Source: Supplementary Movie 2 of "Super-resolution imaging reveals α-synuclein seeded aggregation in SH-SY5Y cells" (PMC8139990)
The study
The authors give undifferentiated human SH-SY5Y neuroblastoma cells unlabelled, sonicated α-synuclein fibrils (seeds) for 4 h with the carrier Bioporter, rinse them, and use DNA-PAINT super-resolution microscopy to study protein aggregates in the cells and their medium.

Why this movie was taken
It is an example of raw data before localization fitting and cluster analysis. It shows a 10x magnified region of seeded cells, fixed and permeabilised 24 h after rinsing. Grey signal is Cy3B on a short DNA imaging strand, which pairs with a docking strand on an aggregate-detecting probe. The file description names the probe as an aptamer (AD-PAINT); the methods describe an antibody for intracellular aggregates, so the probe is unsure. Single panel, 561 nm, near-TIRF illumination. Exposure is 50 ms per camera frame; recordings typically have 4000 frames, but the file has about 500 distinct images, many repeated, so its real duration is unsure. No clock. Scale bar 1 µm.

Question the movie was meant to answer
What does the raw fluorescence signal look like in this small region, where does it appear, and how does it behave over time?

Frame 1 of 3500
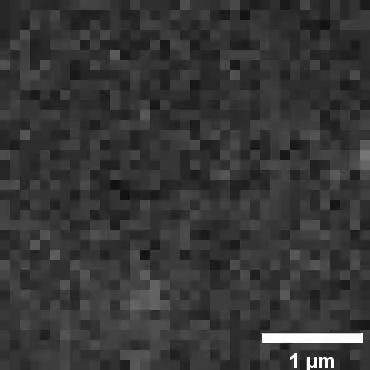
This region, under 4 µm across, is a small part of fixed, permeabilised SH-SY5Y neuroblastoma cells that took α-synuclein fibril seeds for 4 h and then had 24 h to process them. In other work, internalised seeds can reach endosomes and lysosomes, be broken down or secreted, or template the misfolding of the cell's own α-synuclein. Fixation has halted all of this, so nothing here can grow or be trafficked. What still moves is the DNA: Cy3B imaging strands diffuse freely, pair briefly with docking strands on the aggregate-bound probe, and let go. A bound strand stays still long enough to give a spot, while free strands blur into background. Repeated binding at one place would therefore mark a probe-bearing structure, but because the seeds are unlabelled it could not tell an added fibril from an aggregate made by the cell.

At this moment almost no probe site is clearly occupied. Most of the region holds only camera noise and dim background, with one weak patch about 300–400 nm wide and a smaller one at the region's margin. These may be weakly excited or briefly bound strands, or autofluorescence. Darkness in one exposure does not mean aggregates are absent, since most docking strands are empty at any instant.

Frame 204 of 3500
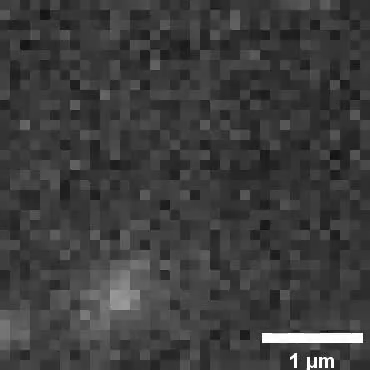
Imaging strands are now binding and leaving at several separate places, and these places are not scattered at random. Over this interval, dim spots a few hundred nanometres across came and went along one oblique band that crosses the whole region, while the areas on either side stayed nearly empty. Some sites lit up, went dark and lit again within roughly 100–200 nm, as expected if docking strands stay fixed and fresh Cy3B strands exchange on them. The two patches of the first frame lie on this band, so brief binding now explains them better than steady autofluorescence.

The brightest spot so far, with its wide halo, may be several strands bound at once or one bound near a slightly defocused site. The band probably traces a long probe-bearing structure: perhaps an extended fibril, or small aggregates lined up along a membrane or process. The apparent jumps between sites are different strands binding, not aggregates moving.

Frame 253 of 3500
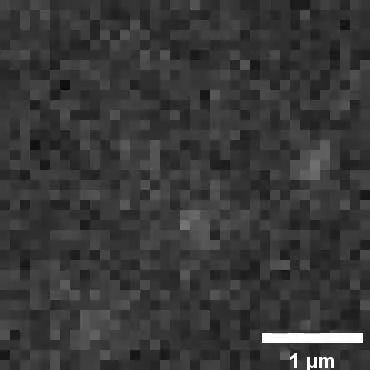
The strand bound at the brightest site has let go or bleached, and binding has shifted to other docking sites while the probe-bearing structure stays put. The bright spot was gone by the next sampled frame, leaving two weaker signals about 300–350 nm to either side of it. One of these probably marks a separate docking site: it stayed lit briefly, faded into diffuse haze, and a faint patch is there again now. In between, hardly any distinct spot was visible, so occupancy is low.

Two new sites then lit up, one near the middle of the region and one over a micrometre further along. Each held its place between the last two sampled frames, as a bound strand would and a diffusing one would not. How long they stayed bound is unsure because of the repeated images. Both lie roughly along the oblique band, which supports a fixed, extended or multi-aggregate structure. The lingering haze could be defocused binding or cell background.

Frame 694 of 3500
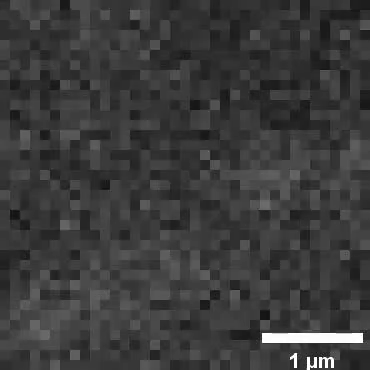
Strand exchange continues at low occupancy, and the upper arm of the oblique band carries the longest binding so far. A site there stayed lit through about 17 successive distinct images, within a few hundred nanometres, before going dark by frame 457; most other events last only one to a few images. One unusually long-bound strand, or quick exchange at a compact cluster of docking strands, would produce this. The lower arm was also visited twice, for several images each time and at nearly the same place, with a dark gap of well over a hundred frames between. Such a return supports a fixed docking site there. A weak signal then came back near the middle, while many images in the second half of the interval were nearly dark.

Two spots appeared more than a micrometre off the band. The first held its place through three images, so something bound there rather than diffusing past; the second lit in one image. The band is therefore favoured but not exclusive: these may be separate probe sites or nonspecific sticking, and only repeat binding could tell.

Now only broad, dim haze lies over both arms, probably from defocused or briefly bound strands. With so few events, a single continuous fibril remains unproven.

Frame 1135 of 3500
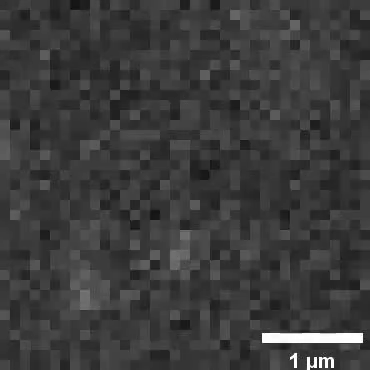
Imaging strands now bind most often in the middle of the oblique band, so the upper arm's earlier dominance was probably chance at low occupancy. A middle site lit, and a broad signal about half a micrometre wide followed, briefly resolved into two spots about 350 nm apart: two neighbouring sites were bound together. That area emptied, lit about 250 nm away, emptied again, and is now occupied within roughly 100 nm of that last position. This return after a dark gap is expected of fresh Cy3B strands revisiting the same docking site or cluster.

The upper arm was also revisited, close to where haze lay at the last note, and went dark again; a lower-arm site is lit now. Nearly every clear signal lay along the band. One exception came late: a spot at the region's margin, about 1.5 µm from the band, held through two successive images. The earlier off-band places did not clearly relight, so scattered probe sites and nonspecific sticking both remain possible. Binding now spans middle and both arms, supporting a fixed, extended array of probe sites, but these spots cannot separate one fibril from aligned small aggregates.

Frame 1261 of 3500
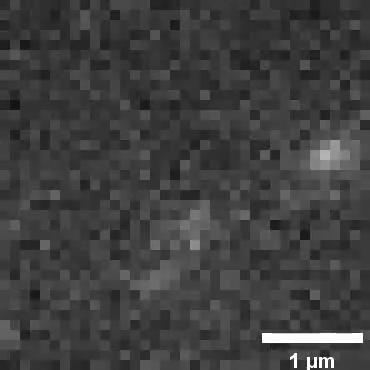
Imaging strands exchange along the whole length of the oblique band, with two of the brightest recent binding events now in its middle and upper arm. The middle and lower-arm sites from the last note first stayed occupied, then went dark. A dim haze followed about 0.7 µm further up the band and faded almost completely, before a bright, compact spot appeared within roughly 200 nm of where the haze began. That spot has now gone and the upper arm is lit over a micrometre away, most simply by a different Cy3B strand. Greater brightness probably reflects longer or multiple binding, or better focus, rather than a larger aggregate.

The middle also shows a dim streak approaching a micrometre long, running roughly along the band. A single in-focus strand would not be this long, so two or more neighbouring sites are probably occupied at once. Weak signals also recur where the lower arm meets the region's margin, so the probe-bearing array may continue beyond it.

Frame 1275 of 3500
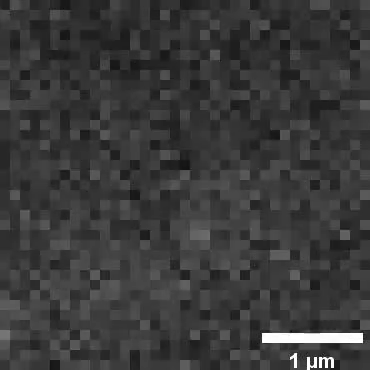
The strand bound in the upper arm has let go or bleached, leaving its docking site dark. It first stayed within about 100 nm of the same place, only slightly dimmer, then vanished with no trail or neighbouring spot. Such an abrupt, stationary loss fits one Cy3B strand unbinding or bleaching. Several strands would have had to leave almost together, so single binding is now the simpler reading of that bright spot, though brief intermediate steps could have been missed.

The streak in the middle of the band did not leave ahead of it. It was still there, somewhat dimmer, while the upper-arm strand remained bound; its lower part then faded as that strand was lost, and its upper part outlasted both as a weak but real patch. The streak's two parts therefore emptied at different times, which supports two or more neighbouring docking sites rather than one blurred strand. The final images are repeats, so the apparent quiet cannot measure how long sites stay empty. The aggregates themselves have not dissolved or moved; their docking strands are simply mostly vacant.

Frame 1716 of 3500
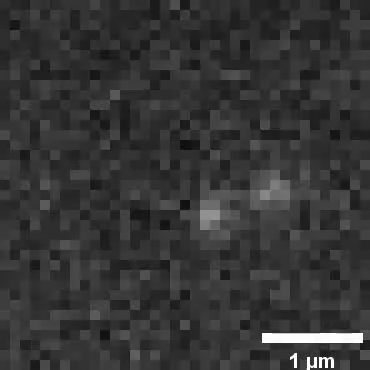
The middle of the oblique band has become almost continuously occupied, and two Cy3B strands are now bound at the same time at separate middle and upper-middle sites about 0.7 µm apart. These resolved spots show directly that at least two docking sites can be occupied together, as proposed earlier for the streak.

Binding first moved among sites in the upper arm, lower arm and lower middle, each lit for a few images. The middle site then lit by frame 1471 and was above noise in essentially every distinct image since, about 40 in a row. Its brightness rose and fell about threefold and its centre wandered by 100–200 nm. One steadily bound strand would do neither, so overlapping binding at closely spaced docking sites is more likely, although an unusually tightly held strand could contribute. The present middle spot lies roughly 150–200 nm from its earlier position and followed a dip, probably a new strand at a neighbouring docking site rather than a moved aggregate.

Weak signals also returned in the upper arm and at the region's margins. Almost every clear event was on the band; one bright spot, about 1.5 µm off it, lit in a single image within about 200 nm of the earlier off-band margin spot. That hints at a second, separate probe site, but two visits could be coincidence.

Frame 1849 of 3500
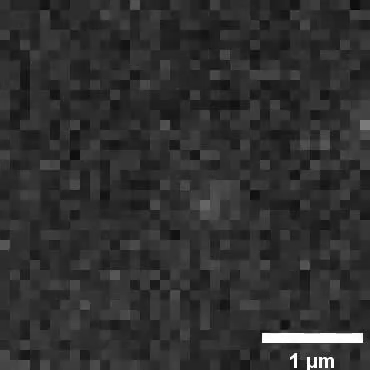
The middle of the oblique band stayed a hotspot of strand binding over nearly this whole interval, then faded. The strand at the upper-middle site left first, while the middle site remained lit within about 100 nm in every distinct image, continuing the long bout that began before the last note. Its signal dimmed, roughly tripled in brightness with a halo, dimmed and recovered again, stretched into a streak of roughly 0.8 µm along the band, then faded to the faint patch left now. One strand bound throughout would not readily brighten and then lengthen, so repeated or overlapping Cy3B binding at closely spaced docking sites is more likely. Yet this site was usually empty earlier, so an unusually persistent bout of binding does not by itself show a denser or larger aggregate.

Meanwhile an upper-arm site, then a lower-arm site, each over a micrometre from the middle, lit for only two or three images, a more usual stay. Both again fall along the band, so the fixed array still fits. A single spot near the region's margin, about 1.7 µm off the band, lit in one image. The fading of the middle reflects unbinding or bleaching, not loss of aggregate.

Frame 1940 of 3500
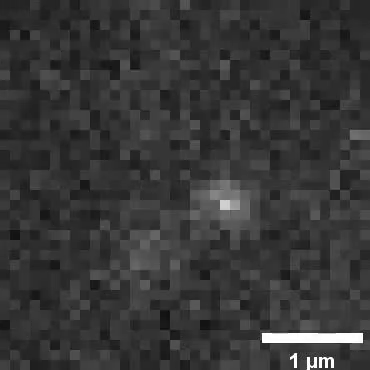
The probe sites in the middle of the oblique band emptied and were then reoccupied, which strengthens the case for a persistent docking cluster there. The middle was weakly lit in two successive samples, nearly dark for the next two, then lit again and is now bright, all within roughly 100 nm. A bound strand that had bleached could not recover this brightness, so a fresh Cy3B strand, or several, most likely bound there.

The end of the upper arm, at the region's margin, did the same: it lit, went dark and returned within about 100 nm, and is now faint. Along the lower arm, a site lit once, and a weak patch now lies about 350 nm nearer the middle, probably a different docking site.

One short streak and a dim haze reached off to one side of the middle, each for a single sample. The probe sites may therefore not form a narrow line, though defocused strands could also explain this.

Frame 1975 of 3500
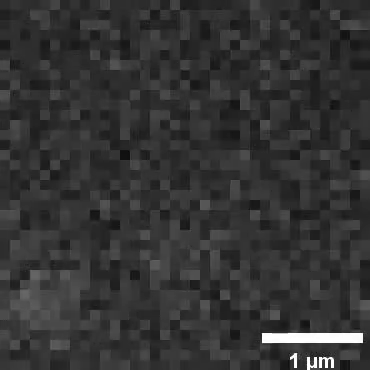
Docking sites along the oblique band filled together and then emptied separately, as expected if each Cy3B strand binds and leaves independently. The middle site dimmed first, perhaps as one of two strands left, but stayed lit within about 100 nm. The lower-arm site nearer the middle also held its place, so the faint patch seen there last time was a genuine docking site or cluster. When an upper-arm site lit about 0.9 µm from the middle, four sites were occupied at once, including weak binding at the margin, spread over roughly 2.5 µm.

The middle and margin sites then darkened while the upper- and lower-arm sites stayed lit for another sample, before those emptied too. Only a broad haze remains, near the far end of the lower arm, where it appeared one sample earlier; it is probably defocused or multiple binding. The staggered losses argue against a general drop in illumination. This simultaneous occupancy strengthens the fixed array, but cannot show that one fibril joins the sites.

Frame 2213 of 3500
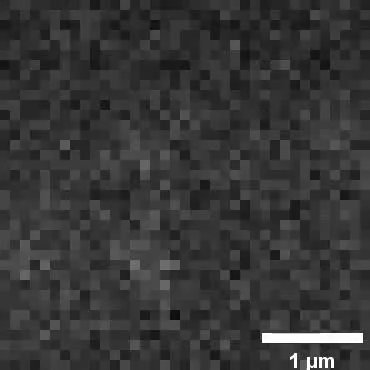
Docking sites along the band were sparsely occupied through this interval, though they did not fall silent. More than a third of the distinct images held no clear spot, and about half as many sites were lit per image as during the earlier busy stretch in the middle. The haze near the far end of the lower arm was lost first, its strands probably unbinding or bleaching.

Brief, compact binding still came at several established places. The outer upper arm lit, then the middle in a single image, then the lower arm near the region's margin for several images. After a dark stretch, an upper-arm site held in three successive images, and the same arm brightened again later. Shortly before now, a site between the lower arm and the middle stayed lit in three images, joined in the last by a separate upper-arm spot. Only a broad, weak patch remains there.

These visits show that docking strands in the middle and both arms can still bind. Such a sparse period is expected when few, independent Cy3B strands bind at random. Some docking strands may also have been lost, since light-driven damage depletes them in other DNA-PAINT work (PMC6321339), but not all. The dark images say nothing about the fixed aggregates disappearing.

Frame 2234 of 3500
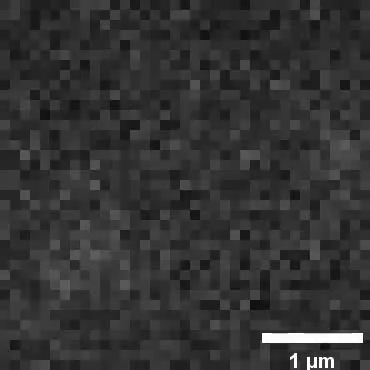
The sites that had just been lit between the lower arm and the middle, and in the upper arm, are vacant, and no compact, bright binding event has replaced them. The only clear change is in the haze between the lower arm and the middle. It stayed within about 200 nm at first, then appeared as a broader, slightly brighter patch about half a micrometre farther toward the lower arm, and has now faded close to noise.

Because fixed aggregates cannot migrate, this shift most likely reflects different Cy3B strands binding at out-of-focus docking sites. Strands lingering loosely in the permeabilised cell are also possible, since a freely diffusing strand would normally blur out within one exposure. The patch's breadth and lack of a stable centre make it weaker evidence for a docking site than the compact spots seen just before.

A fainter lightening also recurs near the upper arm's margin, too weak to call binding. So short a quiet spell is ordinary at this low occupancy and needs no loss of docking strands to explain it.

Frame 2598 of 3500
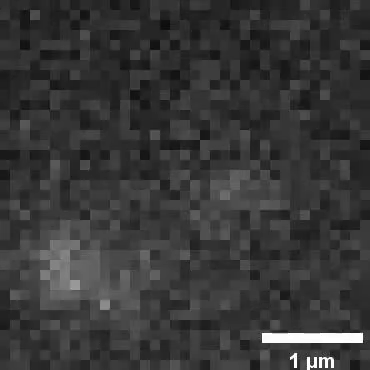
Binding has strengthened again along the oblique band, and the lower arm is now brightly lit. A broad patch in the lower arm and the middle site filled first. For a few images dimmer signals ran on from the middle along the upper arm to the margin, so several docking sites were occupied together over more than a micrometre. After a dark gap, a site about 0.7 µm down the band from the middle, toward the lower arm, held in about 13 successive distinct images. That is clear, sustained binding and makes a genuine docking site or cluster there likely. Long, nearly dark stretches followed, broken by short visits at the lower margin and in the upper arm, before the lower arm lit and the middle became dimly lit again.

This recovery shows that docking strands remain in the middle and both arms, though some gradual loss remains possible. The lower-arm signal is about half a micrometre across and was briefly resolved into two spots nearly half a micrometre apart, so several neighbouring sites are bound at once. They also lie partly side by side, suggesting that the band is broader here. Different strands visiting fixed sites explain these shifts without aggregate movement.

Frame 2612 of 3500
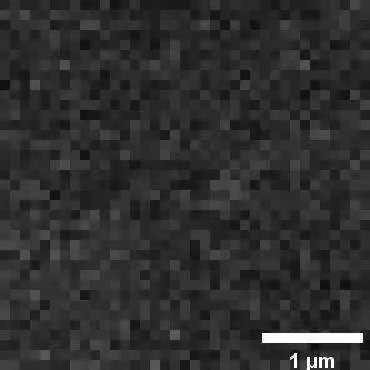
The strands at the lower arm have unbound or bleached, and its docking sites are now vacant, while the middle of the oblique band emptied later. The broad lower-arm signal had gone by the next sample, though the middle still held a patch within about 100 nm of its previous position. Because one site darkened while the other persisted, independent strand loss explains this better than a general drop in illumination or focus.

In that same sample, a weak spot lay between the lower arm and middle, about 0.8 µm from the lost signal, at the edge of its earlier haze. It may be a strand at the docking sites proposed there, left behind or newly bound. Another weak signal at the upper arm's margin probably marks a revisited site.

Both have since faded, leaving only a trace in the middle, barely above noise. The last two images look like repeats, so they cannot time this vacancy; the fixed aggregates need not have changed.

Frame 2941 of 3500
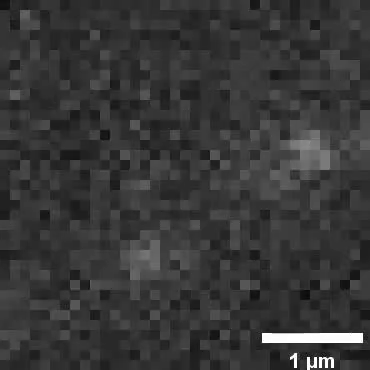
Strands are binding again along the band, now mainly in its two arms, while the middle cluster that was so active earlier stays largely vacant. Short visits came first, in the upper arm, then the middle for a few images, then a lower-arm site and the lower margin, before a nearly dark stretch. The outer end of the upper arm then held the main event: its signal lasted through about 16 distinct images within roughly 100–200 nm and grew about twofold before ending abruptly. One retained strand would explain the fixed place but not the growing brightness, so a second strand binding close by, or quick rebinding, is more likely. A weaker patch about 0.8 µm toward the middle disappeared early in this bout, and a lower-arm site lit briefly late in it. After further nearly dark images, two sites about 2 µm apart are occupied together.

The present upper-arm signal lies roughly 0.4 µm from the site just lost, so a neighbouring docking site is more likely than movement. Its dimmer tail toward the middle suggests a second, perhaps defocused, strand. The other spot falls between the lower arm and middle, strengthening the docking sites proposed there. This renewed binding argues further against extensive light damage, while the shift from middle to arms may be chance.

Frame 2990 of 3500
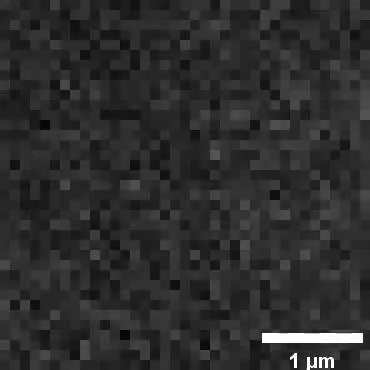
Every clearly occupied docking site has now emptied, but not all at once. The outer upper-arm signal first tightened and brightened within about 100 nm, then was gone as a site roughly 0.5 µm nearer the middle lit. That site lies within about 200 nm of the dim tail in the last note, which supports a second docking site there. It then dimmed to a patchy remnant.

Meanwhile the site between the lower arm and middle stayed lit within about 100 nm over four further samples, after already being lit before the last note. This sustained binding makes a genuine docking site or cluster there likely, whether one Cy3B strand remained bound or several exchanged.

One further spot lit for a single sample nearly 1 µm from it, about 0.3 µm to the side of the band's local axis. The lower arm has already shown side-by-side sites, so this most simply belongs to a broader part of the band there, though nonspecific sticking cannot be excluded. Only faint traces followed, and now none stands above noise; the staggered losses fit unbinding or bleaching, not aggregate loss.

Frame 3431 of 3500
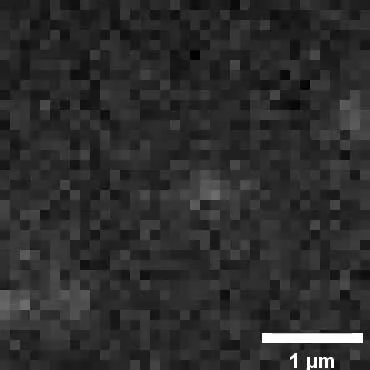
Strands have returned to the middle of the oblique band, so its recent vacancy was probably chance rather than lasting loss of docking strands there. The outer upper arm lit first and was followed by simultaneous signals in the middle and at the upper margin. The middle then stayed lit or hazy through about 18 distinct images, one of its longer bouts, as a broad patch came and went in the lower arm. It emptied before a brighter site lit about 0.75 µm up the band and held for about nine images, near the end with two weaker middle signals lit alongside it.

Two compact spots appeared well away from the band, each in a single image: one about 0.8 µm off it at the start, and a bright one about 2 µm off it later. Neither was seen again at its place in this interval, so scattered probe sites or nonspecific sticking remain equally possible.

Now weak signals lie in the middle, at the upper margin and in the lower arm, spread over more than 3 µm. The two-part lower-arm haze suggests several bound or defocused strands. Late in the recording, strand exchange therefore still maps the same fixed array, without showing whether one fibril or several aggregates carries it.

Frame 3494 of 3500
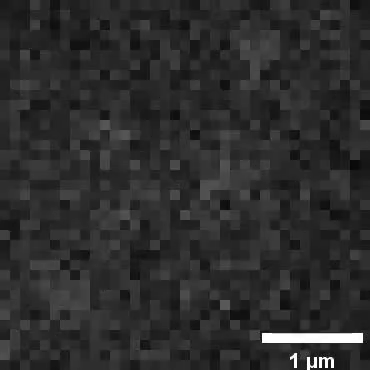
Strand binding concentrated in the lower arm of the oblique band before nearly all docking sites emptied again. The two-part haze there first filled into a patch about 0.8 µm across, then narrowed to a compact spot that held within about 100 nm over three successive samples, with a weaker signal about half a micrometre away in the second. This supports the earlier reading of several neighbouring bound strands, some of which then left, and probably a docking cluster at the compact spot.

The middle site stayed lit for one more sample and went dark as a patch appeared between it and the lower arm. The upper-margin site lasted longer, and the lower arm emptied last. These staggered losses again fit independent unbinding or bleaching.

Only faint patches near noise remain. The recording ends with the probe sites mostly vacant, while the fixed aggregates are presumably unchanged; whether one fibril or several aggregates carry them stays unresolved.

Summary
These SH-SY5Y cells took up α-synuclein seeds and had 24 h to process them before fixation, so the aggregates no longer change. What moves is the DNA: Cy3B imaging strands diffuse, bind briefly to docking strands on the aggregate-bound probe, and leave or bleach. Without a clock, events can be placed only by frame number. At frame 1 almost no docking site was clearly occupied. By frame 204 strands were binding along one oblique band crossing the region, and about 95% of all clear binding events fell on it. Sites filled and emptied independently: an upper-arm strand bound at frame 1261 was gone by 1275. One middle site was lit almost without a break from about 1471 to 1861, emptied, and refilled by 1940. Up to four sites were occupied together between 1940 and 1975. Binding was sparser, but not absent, from about 1975 to 2590; it continued to about 3450 and was almost absent at 3494. Fixed probe sites visited by different strands explain this. The whole field drifts by about 0.3 µm, as a fiducial marker in the wider recording shows; beyond that, no aggregate growth, movement or loss was seen.

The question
The movie answers this clearly for signal behaviour, but only partly for structure. The raw signal is sparse: dim, grainy background with usually one or two spots a few hundred nanometres wide, broader haze and short streaks; about a fifth of the images show no clear spot. It appears mostly along one oblique band over 3 µm long, in the middle and both arms, with rare events to the side. It blinks: most events last one to a few distinct images, stay within about 100 nm, vanish, and recur at the same or neighbouring sites. Frames 1, 2612 and 3494 show near-vacancy; 1261 and 1940 show bound strands. The unknown frame timing prevents dwell times in seconds, and the movie cannot show whether the band is one fibril or several aggregates, or whether they are added seeds.

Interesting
1. The band belongs to a longer structure. In the paper's wider recording of the same field it runs roughly 6 µm, beyond both margins, and shorter pieces lie farther along nearly the same line. It borders a cell-shaped area of sparse binding, with almost no binding on its other side. After drift correction most events lie within about 0.1 µm of a gently bent line, more widely in the lower arm. Small aggregates aligned along the cell's edge or a process therefore seem likelier to me than one fibril, but I am unsure. Localizing all events with membrane and lysosome markers and labelled seeds would test this; unseeded cells would show whether the band needs seeding.

2. The middle site's occupancy was strikingly uneven: lit in nearly every image from about 1471 to 1861, yet in under a tenth before frame 1136. A permanently dense docking cluster should be busy throughout, so overlapping strands during an unusual bout, or one abnormally tight attachment, may contribute. In other work, suspected nonspecific events were often bunched in time while specific binding was steady (PMC7820506). I am moderately sure that the bout is real, unsure of its cause. Dwell-time and qPAINT analysis of the original recording, with single-docking-site and mismatched-strand controls, would test it.

3. A few spots appeared well off the band, around frames 259–271, 1123–1129, 1477, 2995 and 3319, mostly in one image each. They could be small separate aggregates or nonspecific sticking, and I cannot say which; two at one margin were within about 200 nm of each other. Longer recordings would show whether they recur; controls without probe, or with a mismatched imaging strand, would measure sticking.

